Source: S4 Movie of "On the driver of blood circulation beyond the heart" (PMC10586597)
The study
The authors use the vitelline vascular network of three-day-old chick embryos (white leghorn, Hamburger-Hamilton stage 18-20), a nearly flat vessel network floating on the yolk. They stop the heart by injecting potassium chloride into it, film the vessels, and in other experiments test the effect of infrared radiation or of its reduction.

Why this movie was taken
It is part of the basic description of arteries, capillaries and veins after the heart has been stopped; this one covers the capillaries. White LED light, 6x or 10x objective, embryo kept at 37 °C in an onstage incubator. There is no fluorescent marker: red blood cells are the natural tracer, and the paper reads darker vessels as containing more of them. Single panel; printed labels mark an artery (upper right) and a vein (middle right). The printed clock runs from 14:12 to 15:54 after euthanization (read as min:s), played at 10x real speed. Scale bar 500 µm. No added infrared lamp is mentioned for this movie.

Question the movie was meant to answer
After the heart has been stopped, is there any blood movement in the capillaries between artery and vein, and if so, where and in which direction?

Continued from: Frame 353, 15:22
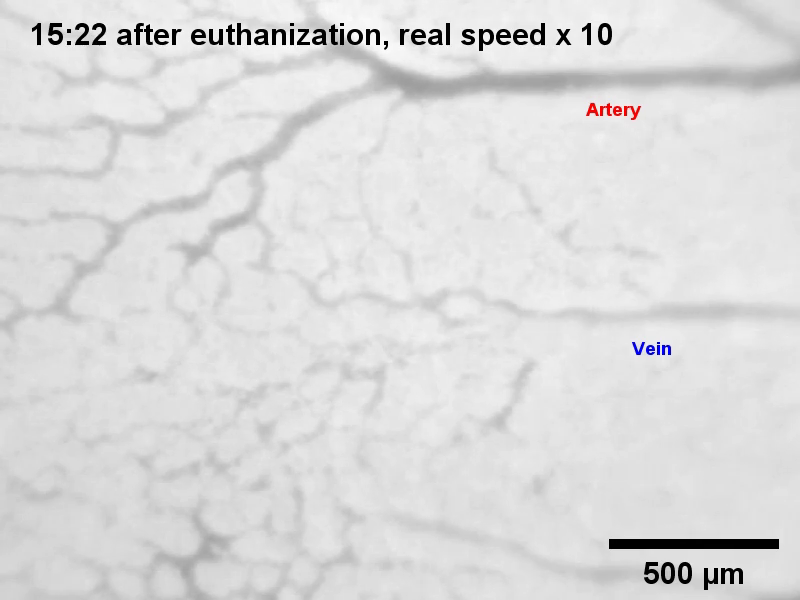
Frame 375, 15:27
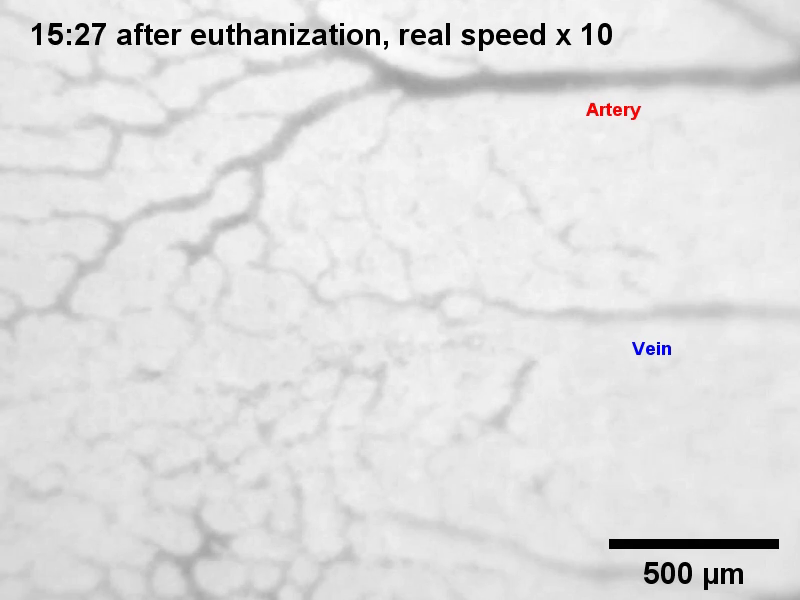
One cell-rich packet moves through the vein while the supply behind it grows sparser. The stretch just beyond the loop is darkest at about 15:24, and the vein farther toward the embryo darkens a few seconds later and is still fuller at 15:27 than at 15:22. Clumps travel in the same direction at about 45 µm/s, so the packet comes from the capillaries.

The chain between the arterial branches and the loop pales slightly, and the direct capillary is a faint thread along which sparse clumps run to the root at about 30 µm/s; both probably carry more plasma. Overall brightening may exaggerate the paling. The step into the denser vein stays put, as a widening of the vein would.

The isolated segment and the broken chain carry no visible traffic. A leaner supply beside a still-filled artery, in which blood creeps toward the branches, points to local redistribution of cells without identifying the drive.

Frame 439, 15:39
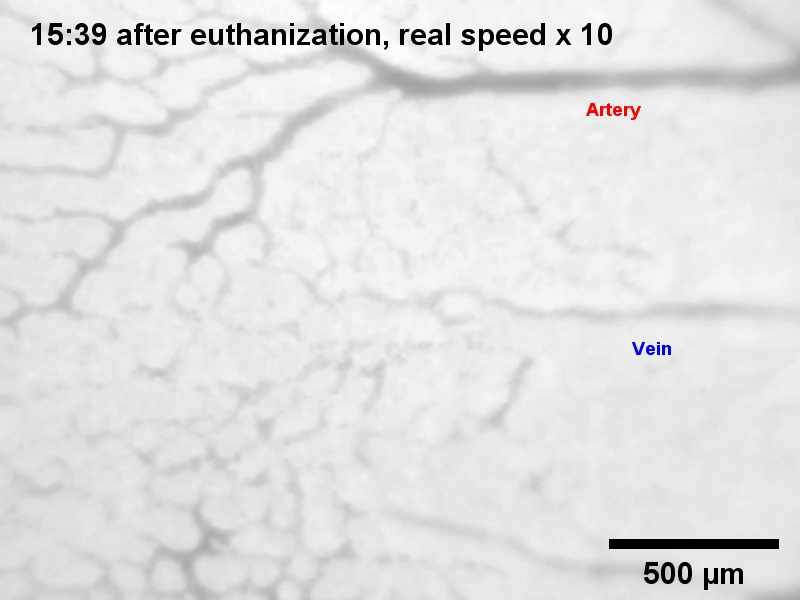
Flow toward the vein persists with fewer cells and greater speed in the capillaries. Sparse clumps run down the direct capillary at about 33 µm/s and along the chain at about 26 µm/s; a dark clump with a pale gap ahead of it can be followed along the chain into its lower part. The vein carries its packets toward the embryo at about 45 µm/s, with one small filling near 15:34, and is on the whole paler. The direct capillary is barely traceable because it carries mostly plasma, yet it is still flowing.

A new event appears on the arterial side: blood in the upper side branch, at a standstill shortly before, now creeps back toward the artery at roughly 4 µm/s. Blood returning from that branch probably joins the stream to the vessels that still flow, so the arterial branches may act as a store. Recoil of their walls could do this, but it is not shown.

The feeder of the lower mesh is almost still, and the isolated segment stays stagnant. The artery stays filled, and the drive is unresolved.

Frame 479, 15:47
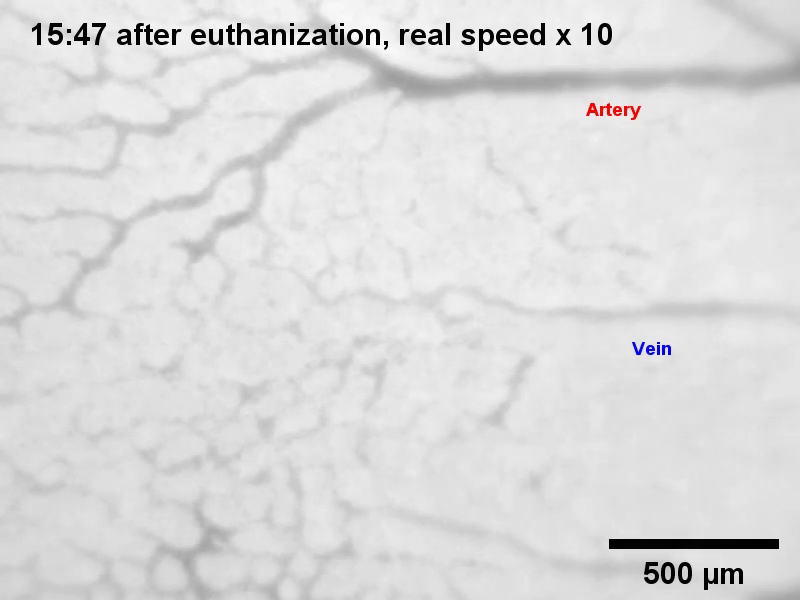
Blood keeps crossing to the vein, faster in the capillaries and leaner than before. Clumps run at nearly 40 µm/s in the direct capillary and about 33 µm/s in the chain, more than twice their initial pace, while the vein moves at about 45 µm/s toward the embryo. The first stretch of vein pales near 15:42-15:45, fills briefly around 15:45, and is lean again by 15:47. The packets show no regular interval.

The middle of the direct capillary loses more of its contrast, in keeping with plasma and scattered cells passing through, since moving clumps still cross it. The short arterial limb leading to the chain also speeds up, whereas blood in the upper arterial side branch continues to creep back toward the artery. Flow is thus concentrating into the chain and the direct capillary, part of it probably fed by the side branch.

The isolated segment remains stagnant and the artery full, so the drive is unresolved.

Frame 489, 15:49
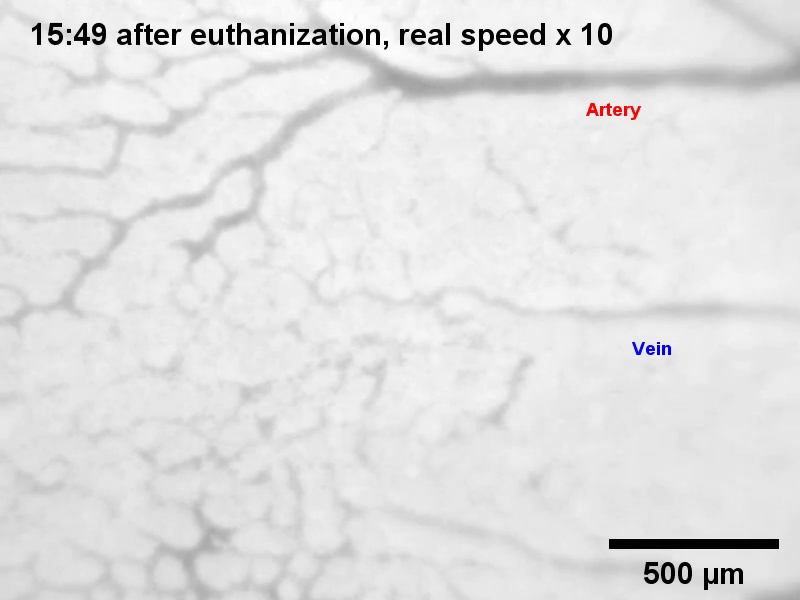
Red cells continue to travel toward the embryo over these two seconds, with little change in how many the vein holds. Sparse clumps move down the direct capillary at about 30 µm/s and along the chain at about 35 µm/s, and finer clumps shift along the vein in the same direction. The column from the loop's upper arm stays thin and continuous, with no new dilute gap. Blood of steady cell content is passing through, so an unchanged darkness here does not mean a pause.

The lower end of the direct capillary is slightly fainter, which plasma-rich blood would explain, though the field brightens over the same interval. The broken chain and the isolated segment below the vein show no travelling cells. The artery keeps its filling and calibre, so this interval adds nothing about the drive.

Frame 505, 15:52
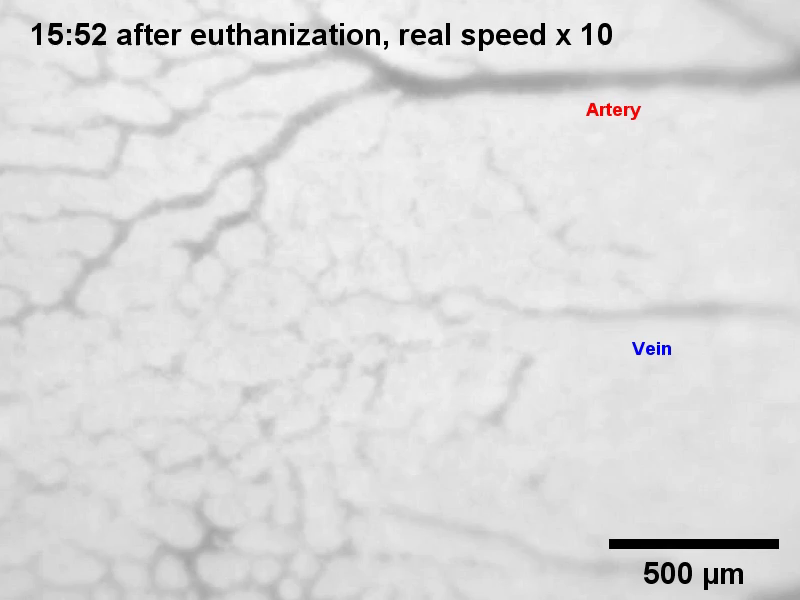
Red cells still flow from the capillaries to the vein at 15:52, in blood that has become leaner. Clumps travel down the direct capillary at about 35 µm/s, along the chain, and on through the vein at roughly 50 µm/s toward the embryo. The loop's upper arm and the stretch just beyond it are paler at the end than at the start, while the step into the denser vein stays in place.

The chain feeding the loop pales, especially on its arterial side. A brief change of sharpness across the whole field near 15:51 exaggerates the loss in fine vessels, so only the change that outlasts it should be trusted. The collecting vessel of the lower mesh still carries cells slowly to the vein.

The isolated segment below the vein stays stagnant. The artery remains filled without visible narrowing, and its upper side branch still creeps back toward it. The driving force cannot be judged from this interval.

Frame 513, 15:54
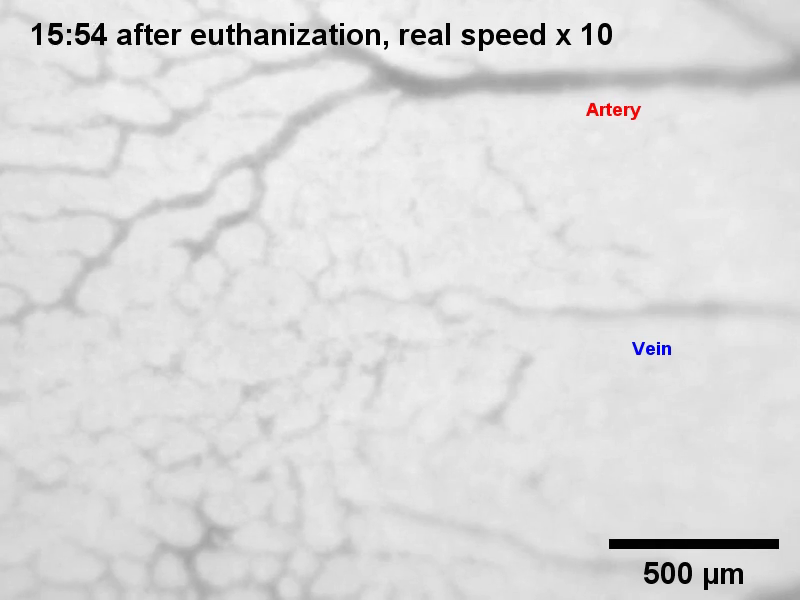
Red cells are still flowing as the movie ends: the vein moves them toward the embryo at about 50 µm/s and the direct capillary carries sparse clumps to the root at about 35 µm/s. The first stretch of vein does not fill again, and the step into the denser vein stays where it was.

Over the whole movie, then, blood moves without an obvious stop along a preferred path from artery through the direct capillary and the chain to the vein and embryo, 14 to 16 minutes after the heart stopped. Clumps and gaps followed inside the capillaries show the direction. Capillary speed roughly doubled while red cells became sparser. The parallel capillary and the vessel feeding the lower mesh nearly stopped, and the upper arterial side branch reversed; the isolated segment and the broken chain never flowed.

The artery stayed full while its blood advanced ever more slowly, from about 14 to about 5 µm/s. Wall recoil, emptying of side branches, shrinkage of the tissue, tilt or a vessel-based drive cannot be separated from this view.

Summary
Normally the heart drives blood through the yolk-sac network from artery through capillaries to vein. Here, 14-16 minutes after the heart was stopped, blood still flows along that path without an obvious stop. Clumps of red cells and plasma gaps travel out along the artery, down the direct capillary and the chain to the small loop, and along the vein toward the embryo. The vein runs at about 40-50 µm/s throughout. The direct capillary speeds up from about 15 to 35 µm/s and the chain from about 14 to 30 µm/s, while the artery slows from about 14 to 5 µm/s.

The moving blood becomes leaner: the middle of the direct capillary loses about two thirds of its contrast, the chain about 40% and the dense vein about 35%. Part of this is optical, because the stagnant isolated segment also loses about a quarter. Some routes fail. The lower mesh, at first fed by an unlabelled vessel, and a faint capillary parallel to the direct one slow almost to a halt by about 15:15-15:20. The isolated segment and the broken chain show no flow at any time.

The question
Yes, blood moves in the capillaries between artery and vein, and its direction is the normal one: artery to capillary to vein to embryo. The evidence is that single gaps and clumps can be followed inside a capillary. Pale gaps run down the direct capillary from about 14:39 to 14:54 and from about 14:59 to 15:10, and a dark clump at 15:12-15:20; the vein shows such streaks in every longer interval. Single cells are not resolved. The step between the thin and dense vein stays in place, so it is not a moving front.

The one clear reversal is on the arterial side: blood in the upper side branch moves away from the artery until about 15:00, stands still, and creeps back toward it from about 15:25. The movie does not identify the drive.

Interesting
1. The whole bed shrinks by about 5-6% in both directions between 14:12 and 15:54. Contraction or slackening of the membrane could squeeze blood along. I am sure of the shift, unsure of its cause; sinking away from the lens might contribute. Strain maps with and without a contraction blocker, at controlled focus, would test it.

2. Flow concentrates into two routes while others stop or reverse, and these two speed up as they lose red cells. Lower resistance of cell-poor blood could explain this, and unequal sharing of cells at branches, known from microchannel networks [PMC6941945], could add to it. I am confident of the speeds, less of the cause. Labelled cells and plasma filmed at higher magnification would test it. The packets are irregular; no ten-second rhythm is found.

3. The upper arterial side branch reverses while the artery stays full and slows. Side branches may act as a store that empties into the routes still flowing, by wall recoil or tissue shrinkage. I am confident of the reversal, not of the cause. Clamping the artery upstream and then the side branch, with wall imaging, would show which one feeds the flow.

